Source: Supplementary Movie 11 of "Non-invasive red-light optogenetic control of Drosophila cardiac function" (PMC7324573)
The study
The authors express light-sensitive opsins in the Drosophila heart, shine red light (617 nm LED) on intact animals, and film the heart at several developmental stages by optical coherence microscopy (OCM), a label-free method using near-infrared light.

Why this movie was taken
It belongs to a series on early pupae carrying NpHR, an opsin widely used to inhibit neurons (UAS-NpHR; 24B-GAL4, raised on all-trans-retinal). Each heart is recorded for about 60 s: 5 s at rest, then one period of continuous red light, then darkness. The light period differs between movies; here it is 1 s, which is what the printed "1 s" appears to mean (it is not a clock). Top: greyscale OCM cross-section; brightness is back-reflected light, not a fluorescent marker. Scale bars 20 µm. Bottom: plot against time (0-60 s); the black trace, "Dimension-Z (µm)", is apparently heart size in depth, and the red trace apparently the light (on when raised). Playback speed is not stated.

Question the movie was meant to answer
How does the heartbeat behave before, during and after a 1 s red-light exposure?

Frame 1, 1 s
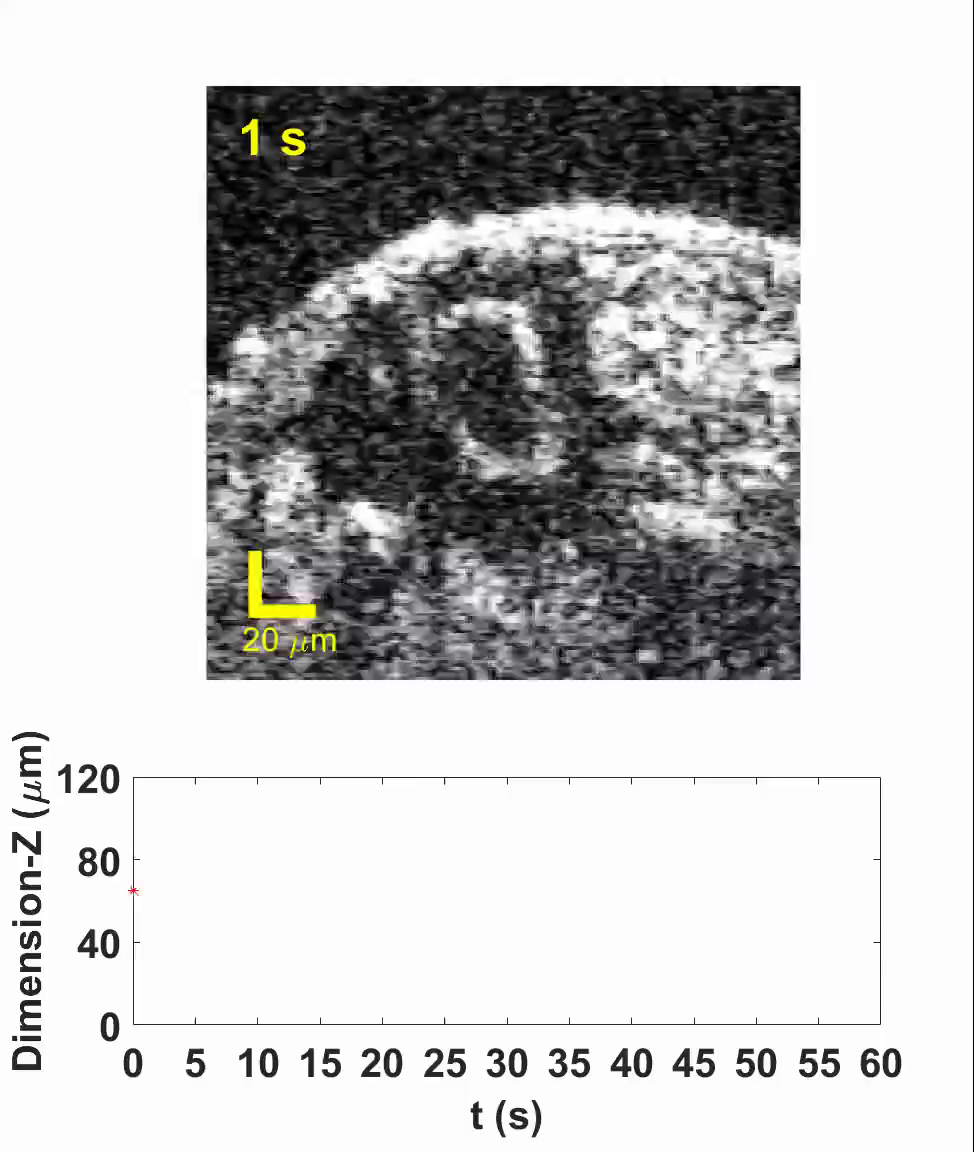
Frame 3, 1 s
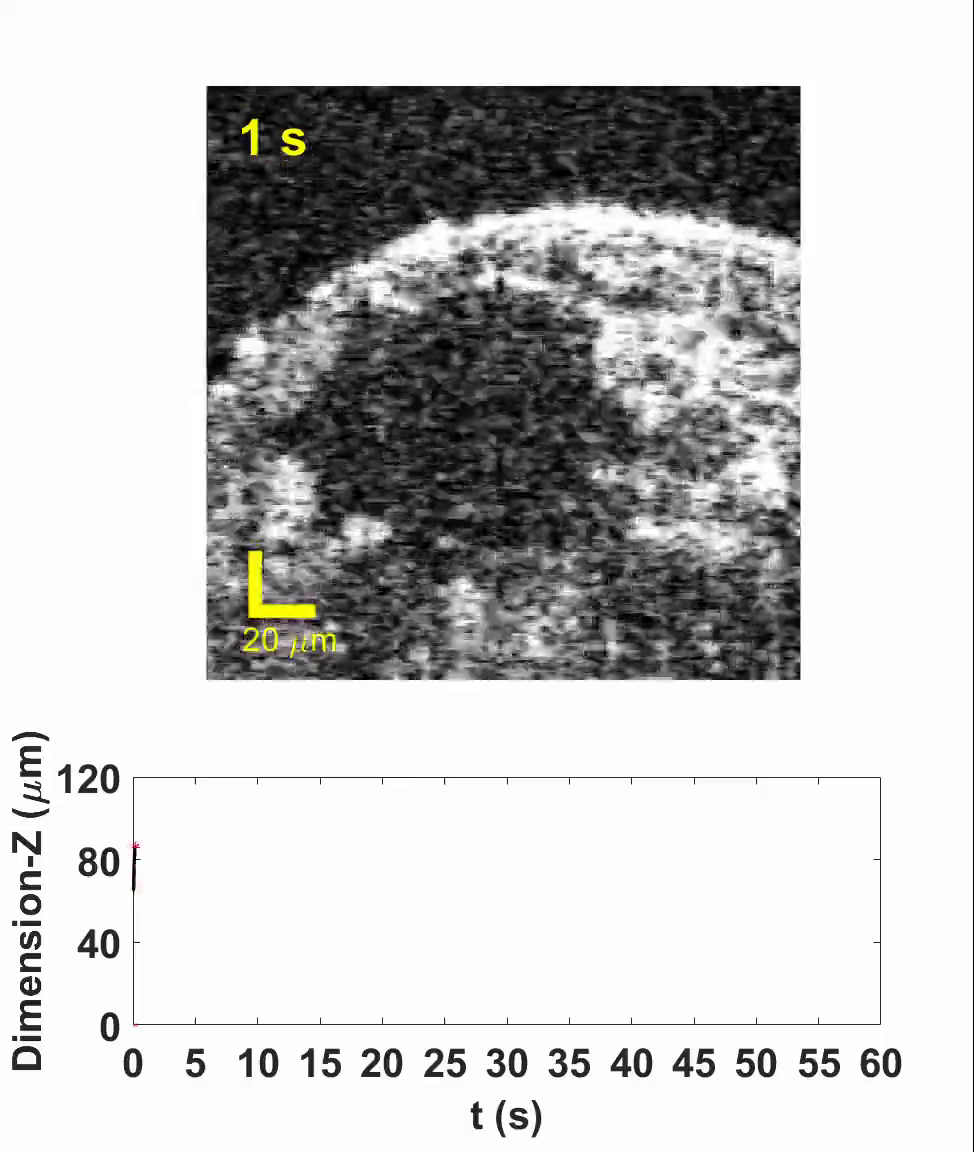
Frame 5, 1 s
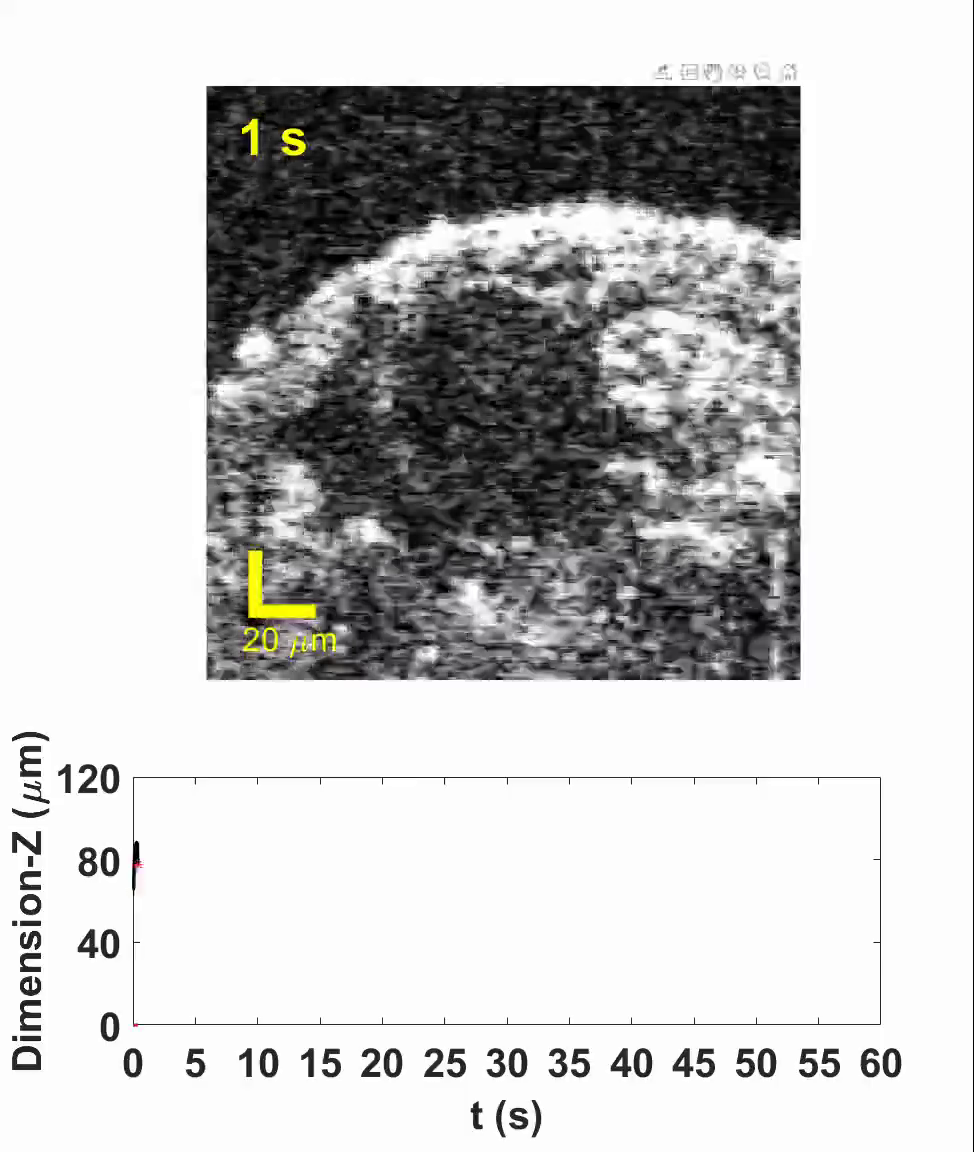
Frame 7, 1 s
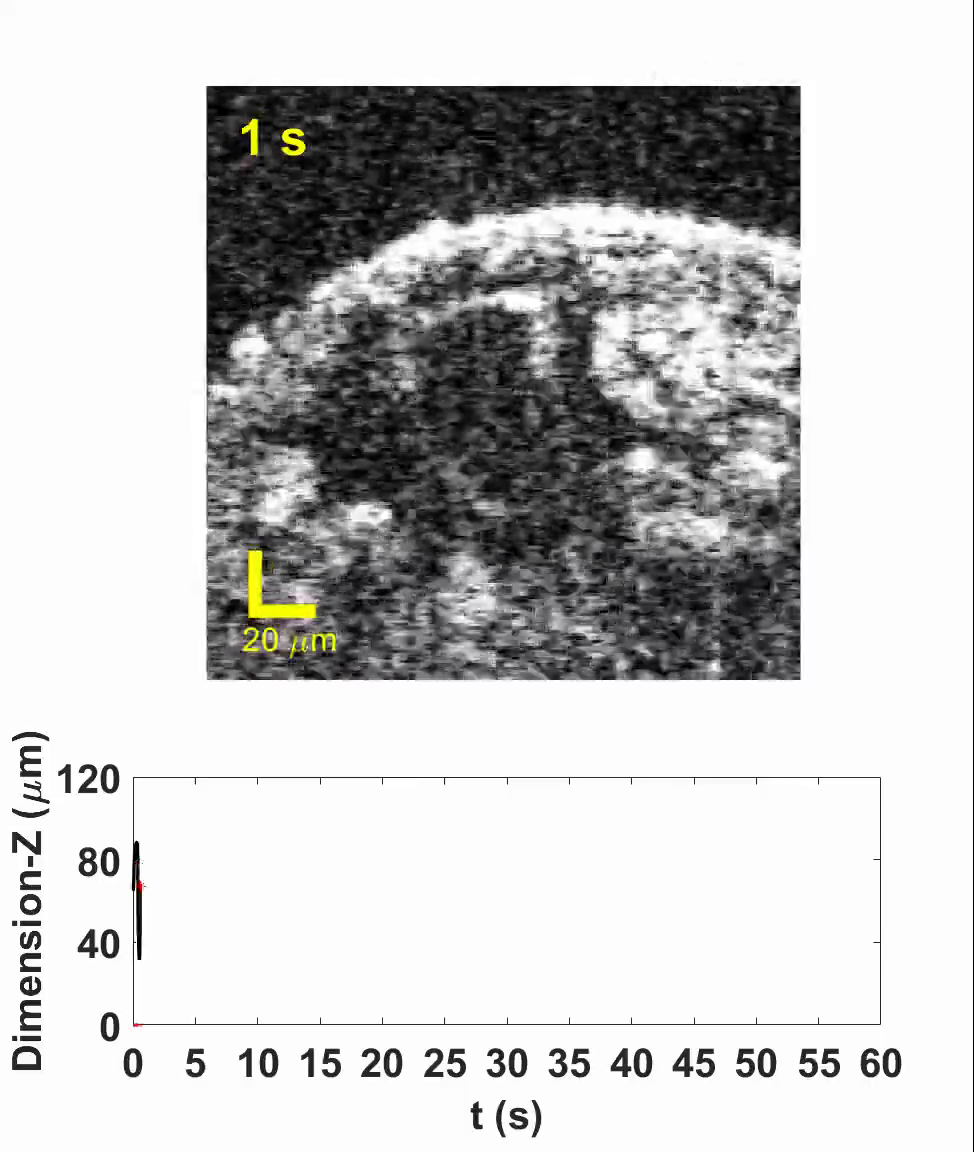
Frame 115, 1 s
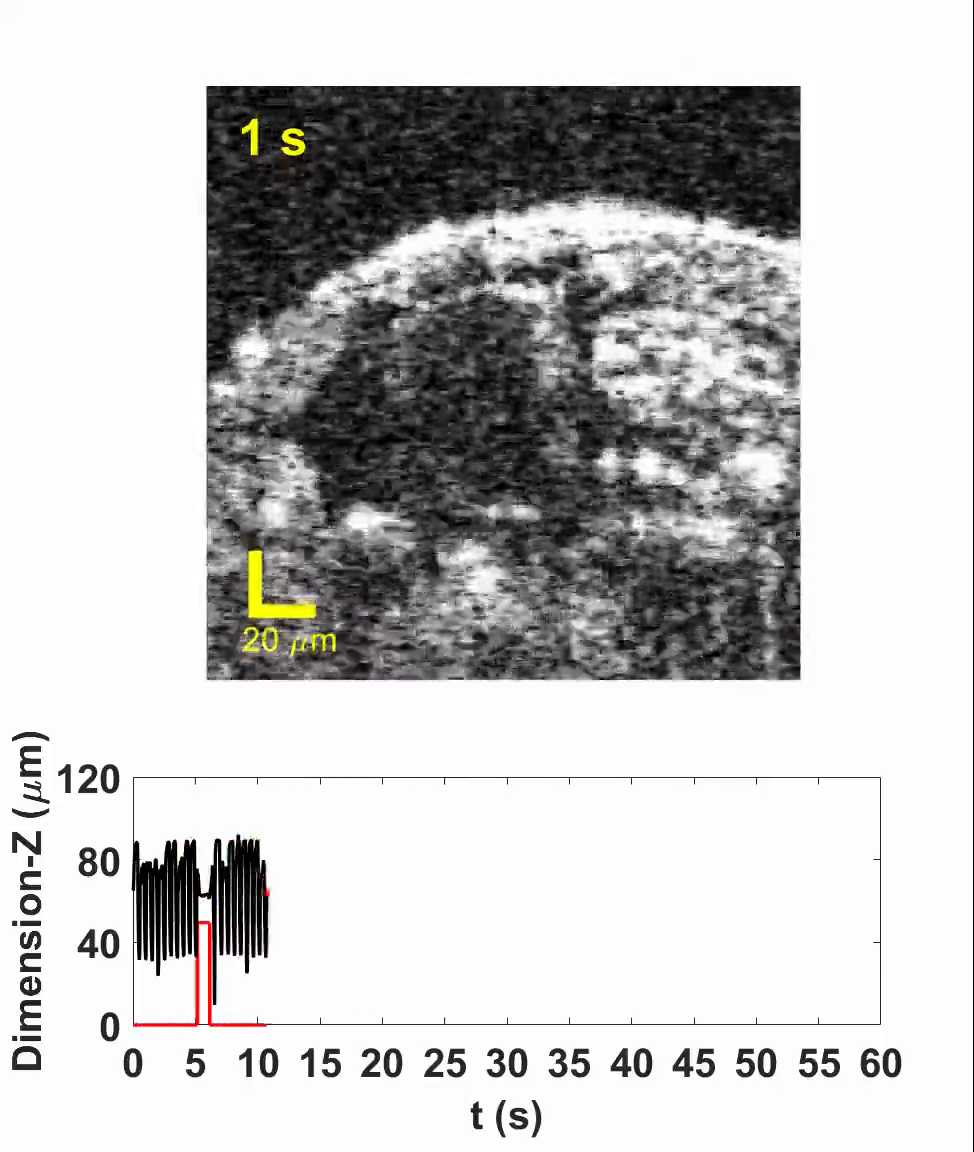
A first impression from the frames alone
The arrested heart sits at an intermediate, flattened depth and deepens after light-off before any contraction. Seen: during the light the plotted depth holds near 63 µm, between the usual trough (about 33 µm) and full diastole (75-88 µm). By the earlier notes the chamber keeps its diastolic width while its ventral wall is lifted, and after light-off it deepens to about 77 µm before contracting. Known: a tube whose cardiomyocytes are simply silenced should relax toward diastole, and 24B-GAL4 also drives expression in other muscle. Inference: the full diastolic depth may be actively held by alary or body-wall muscle that the light also silences, so the resting heart shape would depend on muscles outside the heart. Alternatives are loss of venous return, a shift of the tube through the imaging plane, or passive settling.

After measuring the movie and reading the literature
Light-stopped fly heart rests shallower than normal filling
When light stops the heart of a larva or young pupa carrying NpHR, the heart rests shallower than in its fullest normal filling (6 of 6 movies, about three animals), and in the one pupa whose walls could be traced it also spread sideways; whether lost muscle pull or lost fluid filling causes this is untested.

The cause of this effect cannot be settled here: heartbeat and any outside muscle stop together in every movie, no movie restricts the opsin to one tissue, and there is no 3D imaging.

What is seen is that the stopped heart does not sit at its fullest diastole. In Movie 11 it holds about 63 µm during the light, against 75-89 µm in ordinary diastole and about 33 µm in systole. The ventral wall is visibly lifted and a depth profile made directly from the pixels shows the same step. Depth falls below the tallest diastoles in 6 of 6 movies from about three animals: one pupa in Movies 11-14, another in Movie 6, a larva in Movie 5. Movie 6 also has some equally shallow dark diastoles, so there depth alone is not exceptional.

Shape could be measured reliably in one animal. In Movie 6, from the largest dark diastoles to the end of light, width goes from 126 to 140 µm, depth from 132 to 108 µm and area from 13,200 to 11,800 µm2. The larval contour instead gave a narrower chamber and 27% less area, but it cuts off a faint wall.

The second half of the claim is narrower than stated. Deepening before the first contraction occurs in 4 of 6 movies, all one pupa. Movie 6 contracts first (depth 107, 86, 82 µm), then deepens to 135 µm; in the larva a small rise goes with narrowing.

Tissue beside the heart also moves: right-edge brightness drops far below its dark range and recovers in 4 of 4 movies of that pupa, in Movie 11 from 162 to 52. Independent work with the same driver and opsin stock shows body-wall muscle hyperpolarised by light, and cutting alary muscles can collapse insect heart chambers. Lost outside pull is therefore a fair lead, at about 40%. Against it, in Movie 11 the side tissue moves after depth has dropped and recovers after depth has risen. Lost hemolymph filling is nearly as likely, supported by the area loss and slow creep; elastic recoil and sliding through the plane remain possible.

The source paper plots the lifted wall in Fig. 5a and, less clearly, Fig. 4b,d, but calls the arrest relaxed and quantifies rate. Its Fig. 1d trace sits near diastole, so the size of the effect varies. The practical lesson, for these few animals, is that NpHR arrest with this driver should not be assumed to equal normal full diastole.

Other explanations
1. Lost filling or redistribution of hemolymph once pumping stops (about 38%, essentially tied). For: area falls; slow creep for seconds (Movies 13, 14, 5); full depth returns with the first beats in Movie 6; pre-beat deepening could be fluid pushed in by another segment beating earlier. Against: width rises in Movie 6; side tissue moves.
2. Elastic recoil: normal deep diastole is rebound after systole, so without systole the tube sits at its slack shape (about 12%). For: in Movie 6 contraction precedes deepening. Against: in 4 of 6 movies deepening precedes local contraction; slow creep.
3. Sliding of tube or tissue through the imaging plane (about 9%). For: side tissue changes appearance, not just position. Against: cuticle outline and bright cuticle spot stay put; similar change in three animals. Not excluded without 3D.
4. Trace artefact or light leak (about 1%). Against: wall visible in the pixels and in pixel M-modes.
Dark control tried: an apparent spontaneous pause in Movie 13 (52.6-53.7 s) climbs toward full depth in the trace, which would favour a light-specific effect, but the frames show no clean pause; inconclusive.

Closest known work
Nearest: PMC6789470 (opened): same opsin stock #41752 and 24B-GAL4 in larvae; light stops the heart and hyperpolarises heart and, more robustly, body-wall muscle; nothing on chamber shape in the passages read. PMC10822924 (opened): review; alary muscles proposed to control diastolic inflow, cutting can collapse the chamber, active or elastic role unresolved. PMC6737974 (opened): pre-pupal filling through ostia in step with the cardiac cycle; supports the filling rival. PMC7324573 (source, opened). PMC10710430 (abstract only). Left as new: the measured shallow resting state with a wide, flattened shape (shape in one pupa) during opsin arrest; not found in five searches, which cover only open papers' titles and abstracts.

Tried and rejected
Generality of pre-beat deepening: rejected (4 of 6 movies, one animal). Larval width and area: contour cuts the faint right wall; its values went against widening and are reported but not used. Movies 11-14 were not contoured because of poor side-wall contrast. Spontaneous-pause control in Movie 13: inconclusive. Not run: the full dark distribution of D/W, and side-tissue displacement in Movies 5 and 6.

